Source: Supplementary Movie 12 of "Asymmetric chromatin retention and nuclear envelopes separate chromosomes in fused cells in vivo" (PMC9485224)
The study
In intact, dissected brains of third-instar Drosophila larvae, the authors use a 532 nm pulsed laser to fuse a neural stem cell (neuroblast, NB) with an adjacent, smaller ganglion mother cell (GMC). They film the resulting hybrid cell, which contains chromosomes and centrosomes from both cells, by spinning disc confocal microscopy.

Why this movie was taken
It follows centromeres and microtubules together in a wild type hybrid cell. EGFP::Cid marks centromeres (cyan in the merge, white in the single channel labelled Cid-EGFP); cherry::Jupiter marks microtubules (white, merge only). Blue arrows mark NB Cid and orange arrows mark GMC Cid. The file opens with a title card and ends on the single Cid channel. Neighbouring cells may also carry Cid signal. The clock is h:mm:ss and reads 0:21:00 in the last frame; the frame interval is not stated for this movie. The printed scale bar is 1 µm.

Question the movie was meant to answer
Where are the NB and GMC centromeres relative to each other and to the centrosomes, and how does this change over time?

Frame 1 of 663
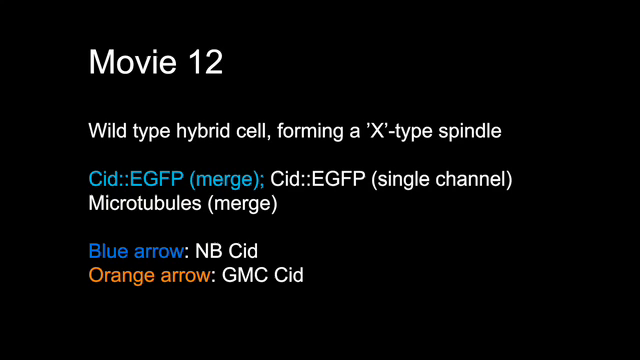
A larval Drosophila neuroblast is a stem cell that normally divides asymmetrically, renewing itself and budding off a smaller ganglion mother cell (GMC), which usually divides once more to make neurons or glia. In each cell, centromeres carry the histone H3 variant Cid (CENP-A), on which kinetochores assemble to capture spindle microtubules; EGFP::Cid therefore reports where each chromosome's attachment site lies. Cherry::Jupiter binds microtubules, showing asters at active centrosomes and later the spindle. In neuroblasts, other work shows that one centrosome stays active as a microtubule-organizing centre through interphase, so centromeres could be held near it before mitosis begins.

Laser fusion puts both chromosome sets and both cells' centrosomes into one cytoplasm. The experiment asks whether centromeres of different origin mix or stay apart, and whether their position follows particular centrosomes. With centrosomes from two cells, more than two spindle poles could form. The title card says this wild type hybrid will form an "X"-type spindle, which probably means two bipolar arrays crossing or joined near their middles, though the movie has yet to show this.

No cell is visible yet, so its cell-cycle stage, centrosome number and centromere arrangement remain unknown; the card supplies only genotype, markers and the expected spindle class.

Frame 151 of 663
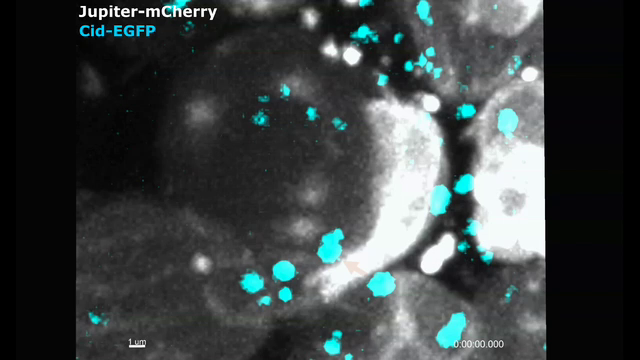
The hybrid cell is now visible at clock zero, with fusion apparently done before filming, and its two centromere sets lie apart. The arrow assigns a large, bright Cid cluster at the cell's edge to the GMC. Five or so smaller, dimmer foci on the opposite side of the large, round cell are probably NB centromeres, though no arrow marks them yet. The GMC centromeres may look brighter because several are packed together, but a real difference in Cid per centromere is also possible.

Cherry::Jupiter forms about four diffuse patches and no spindle, suggesting prophase or slightly earlier. These are probably centrosomal asters: two far apart flank the presumed NB foci, and two closer together lie near the GMC cluster. Each centromere set may therefore sit beside its own cell's centrosomes, but one image cannot establish their origin. The intensely labelled crescent appears to be a neighbouring cell pressed against the hybrid, and many surrounding Cid foci belong to other cells.

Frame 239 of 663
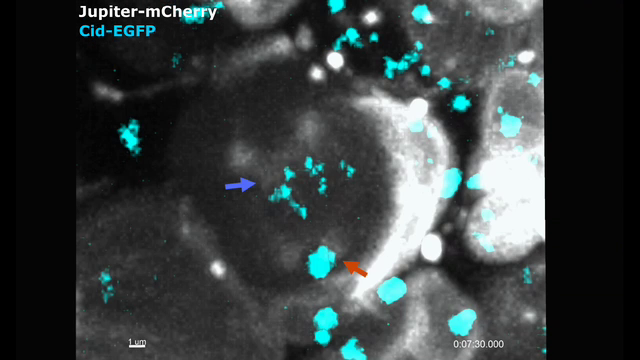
The NB centromeres are leaving the edge of the hybrid cell and moving inward together with the two NB-side asters, while the GMC centromeres stay together. The arrows now confirm the presumed NB foci. They hold a shallow arc for about five minutes, start to lose it by 6:00, and by 7:30 spread into a looser group of more foci near the cell centre. This nearly halves the distance to the GMC set, from about 9 to 5 µm, but the two sets do not mix.

The NB-side asters also shift inward by about 3 µm and draw closer together, and the NB set stays about 2–3 µm from their midpoint throughout. It therefore travels with its aster pair rather than leaving it, as expected if the two are coupled, although rotation or a focal change could carry both. At 7:00 faint Cherry::Jupiter signal appears between these asters, and by 7:30 it reaches the nearest NB centromeres. The NB nuclear envelope has probably opened and prometaphase begun, but neither marker reports the envelope.

The compact GMC cluster remains beside two faint asters, consistent with each set keeping its own centrosome neighbours. One of them is hard to see from about 4:00 to 6:30, which may be only loss of focus or overlap.

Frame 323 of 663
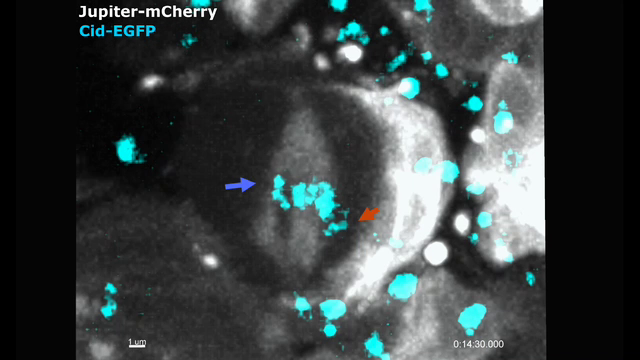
The hybrid cell builds a spindle with microtubules from both the NB and GMC sides and gathers the two centromere sets into one near-continuous plate, probably approaching metaphase. NB chromosomes engage first. At 8:00 all four asters are still visible, and Cherry::Jupiter already joins the NB-side pair beside the NB centromeres. By 9:00 fainter microtubules also run from the GMC-side asters to the NB centromeres, giving an array with three arms. The arm to one NB-side aster then shortens and is gone by 10:30, perhaps because that aster swings inward or out of focus. By 11:00 the tapered spindle holding the NB centromeres runs from the other NB-side aster to near where the GMC-side asters had lain, so it is probably not an NB-only spindle.

The GMC centromeres still lag, perhaps because their nucleus opened or their chromosomes were captured later. Smaller foci clearly separate from the NB-facing side of their cluster by 10:00, and by 14:30 the set has moved inward to meet the NB set, probably as kinetochores biorient and congress. The released foci look closer in size to NB foci, favouring tight packing as the reason the cluster looked bright.

By 13:30 a second, shorter array with its own tip stands on the GMC side, and by 14:30 the spindle has two lobes on one side of the plate and one broad mass on the other. Parts of an X thus appear in turn, although four spindle poles are not resolved at once. The arrows still place NB and GMC centromeres at opposite ends of the plate; Cid alone cannot exclude mixing where they meet.

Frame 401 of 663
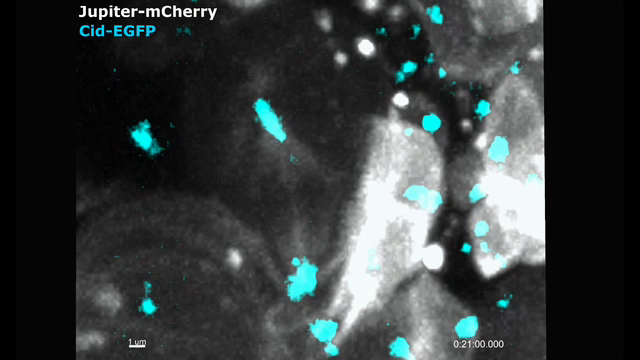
The hybrid cell completes alignment and divides its combined chromosomes into two groups, so two centromere sets end in a bipolar anaphase. By 16:30 the spindle's separate lobes have merged into one tapered array. The poles probably cluster or lie close together, and four distinct poles are never resolved here. The arrows keep NB and GMC centromeres at opposite ends of the plate through 18:30 and still do so at 19:00, so sharing a spindle has not visibly intermixed them.

Paired Cid foci straddling the plate fit sister kinetochores pulled toward opposite poles. Anaphase begins between 18:30 and 19:00, when two parallel rows of centromeres stand about 2 µm apart. One GMC-side focus stays off the plate until then, and at 19:00 a focus lies just beyond the lower row on the same flank, so it probably travels with that group. At 20:00 several foci trail between the separating groups, perhaps from late or faulty attachments. Those behind the upper group lie on the flank last labelled GMC, but no arrow confirms their origin. By 21:00 nearly all have joined two compact clusters about 10 µm apart.

Faint Jupiter bundles between the clusters suggest a telophase midzone. The lower cluster's position near the cell edge hints at unequal division, though no completed cut is clear. Without arrows, origins within each cluster cannot be assigned.

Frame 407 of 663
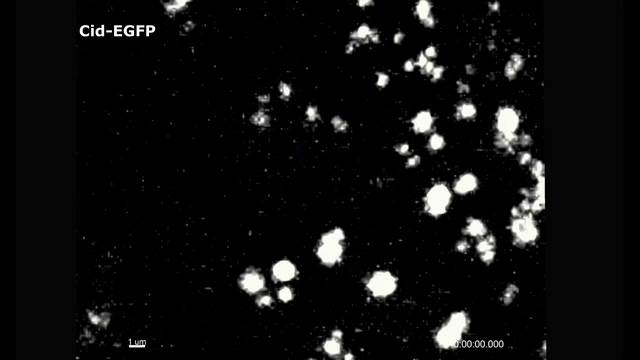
The hybrid cell has not moved on from telophase. The recording has returned to clock zero and now shows Cid alone, so the two compact clusters of 21:00 are replaced by the starting arrangement, with NB and GMC centromeres apart.

With microtubules removed, the presumed NB centromeres stand out as about five faint foci in a shallow arc. The compact, two-lobed bright cluster roughly 9 µm away is probably the GMC set, though no arrow marks either yet. A diploid Drosophila cell has eight chromosomes, so five foci suggest that some NB centromeres lie together or out of focus. Homologue pairing, common in fly somatic cells, could contribute. The GMC centromeres are packed too tightly to count, and their signal looks saturated, so brightness cannot compare Cid per centromere.

Separation therefore precedes spindle assembly rather than being created by it. This view cannot test the link to centrosomes, and the other bright clusters nearby probably belong to neighbouring cells.

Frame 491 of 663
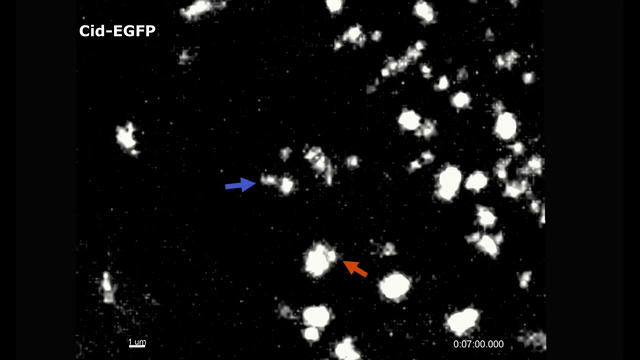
The NB centromeres give up their position at the edge of the hybrid cell and move inward, while the GMC centromeres stay packed in place. Cid alone shows two speeds. Over the first 5:30 the NB foci keep their arc and creep inward by only 1–2 µm; by 7:00 they have advanced about another 2 µm and the arc has collapsed into an irregular group. That switch probably marks nuclear envelope breakdown and first capture by microtubules, as suggested earlier. One stretched NB focus could be a centromere under pull, or simply overlapping foci.

The GMC cluster and a neighbouring cell's bright cluster wobble but end within about 1 µm of where they began, which weakens the earlier alternative that whole-cell rotation moved the NB set. The GMC cluster only changes outline, its small lobe becoming more distinct, so its chromosomes probably lag in engaging the spindle. A faint focus appears beside it from 3:30, of uncertain origin. The sets approach but do not mix.

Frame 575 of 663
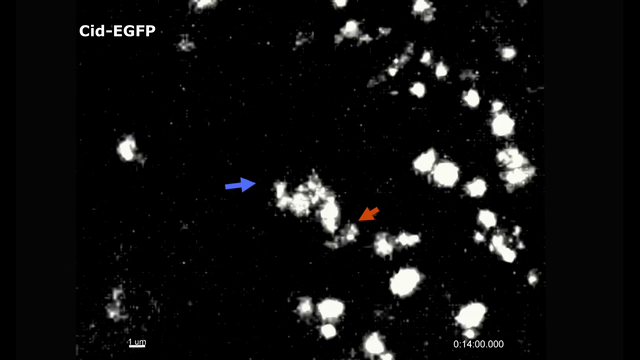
The GMC centromeres now break up their cluster and join the NB set in one oblique, near-continuous plate about 6 µm long. The NB centromeres keep rearranging from 7:00 to 12:30, spreading into a ring-like group and then an uneven arc, as expected for chromosomes attaching and congressing on the forming spindle. The GMC cluster stays mostly compact until about 9:00, with only small bumps on its NB-facing side. By 10:00 dimmer foci separate there, and by 12:30 several can be told apart, so GMC chromosomes probably engage microtubules one after another rather than all together.

The remaining gap closes between 12:30 and 14:00, suggesting rapid kinetochore-driven movement once GMC chromosomes engage microtubules; shared tissue drift is too small to explain it. At 13:00 one group of GMC centromeres splits off away from the NB set, probably chromosomes still pulled toward one pole, and at 14:00 a few faint foci trail at the marked GMC end. The elongated bright body beside them is probably GMC centromeres entering the plate, but no arrow confirms this. The ends keep their NB and GMC identities, while mixing at the junction remains unresolved.

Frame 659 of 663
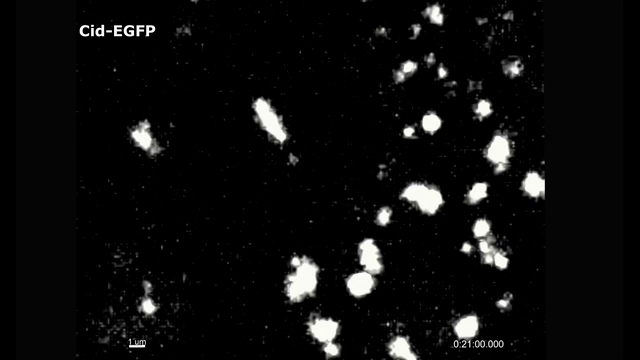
The hybrid cell tightens its combined chromosomes into a metaphase plate, then pulls the sister centromeres apart in a single bipolar anaphase. From 14:00 to 16:00 the trailing GMC centromeres draw in and the plate turns across the future division axis. By 18:30 it has shortened from about 6 to 4–5 µm, and Cid foci form two facing rows, as expected for bioriented sister kinetochores under tension. NB and GMC centromeres are still marked at opposite ends, so they share the plate without evident wholesale mixing.

Anaphase starts between 18:30 and 19:00, when a clear gap opens between the rows and both ends still carry their labels. The groups are about 2 µm apart at 19:00, just under 4 µm at 19:30 and roughly 10 µm by 21:00, probably through kinetochore pulling plus spindle elongation. The off-plate GMC-side focus persists through 18:30; a similar one then lies beside the lower group, so it may simply have joined it. One faint focus trails the upper cluster at 21:00. Compaction and saturation hide whether parental sets remain side by side within each cluster.

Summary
Kinetochores form on Cid-marked centromeres and link chromosomes to spindle microtubules, so Cid shows how the hybrid cell handles two chromosome sets. At 0:00 the NB and GMC centromeres lay about 9 µm apart, with a pair of diffuse Jupiter patches, probably centrosomal asters, near each set and no spindle. The NB centromeres crept inward for about 5:30, then left their arc between 6:00 and 7:30, probably at nuclear envelope breakdown; their two asters moved inward with them. Microtubules reached the NB centromeres first, by 7:30 from the NB-side asters and by 9:00 also from the GMC side, making a three-armed array. One NB-side arm was gone by 10:30, leaving by 11:00 a tapered spindle between the other NB-side aster and the GMC side. The GMC cluster stayed mostly compact until about 9:00 and was loosening by 10:00. A second, shorter array stood on the GMC side by 13:30, and the two sets met in one plate by about 14:00–14:30. By 16:30 the spindle lobes had merged into one tapered array. The plate tightened, with the sets still marked at opposite ends when anaphase began between 18:30 and 19:00. One bipolar anaphase left two groups about 10 µm apart at 21:00. Cytokinesis was not seen to finish.

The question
The movie answers this partly. It shows clearly that NB and GMC centromeres begin apart, approach without evident mixing, and occupy opposite ends of a shared plate. The evidence is the merge from frames 151 to 401 and the Cid channel from 407 to 659; frames 239 and 491 show the separation well. The link to centrosomes is supported but not proved. Each set starts near its own pair of asters, and the NB set stays about 2–3 µm from the midpoint of its pair while both move inward before the spindle forms. No marker identifies centrosomes or their origin, and later microtubules from both sides serve the NB centromeres. In the paper's cnb RNAi hybrid (Supplementary Movie 13) the two sets are labelled as merged by 16:30 on its clock, while asters are present and before a spindle forms, so the separation here is not inevitable after fusion. Mixing at the plate's junction and the arrangement after anaphase remain unresolved. Correlated positions cannot show that centrosomes keep the sets apart.

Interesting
The GMC centromeres engage later than the NB set, yet both divide in one anaphase. Their envelope may open later, or nearby microtubules may be scarcer; the GMC-side asters do look fainter when the spindle starts. I am fairly sure of the lag, not its cause. GMC chromatin also joins late in another wild type hybrid (Supplementary Movie 4). A nuclear import reporter and kinetochore markers would separate these explanations, and blocking the spindle checkpoint would show whether anaphase waits for the GMC set.

The spindle starts from four asters, passes through three arms and separate lobes, and ends as one bipolar array, suggesting pole clustering. Confidence is moderate, because four spindle poles were never resolved together and one aster may have left the focal plane. A centriole marker imaged in three dimensions, with and without the kinesin-14 Ncd, would test this. The authors report that parallel spindles predominate when fusion is induced close to envelope breakdown, so this X-type cell was probably fused earlier.

During anaphase, foci trailed behind the upper group on the flank last labelled GMC, and one still trailed at 21:00. This could reflect late attachment of GMC chromosomes, but their origin is unmarked, and viewing angle and saturation add doubt. Unsaturated volume imaging with a histone marker, and parental chromosomes tagged differently, would test for missegregation and mixing.

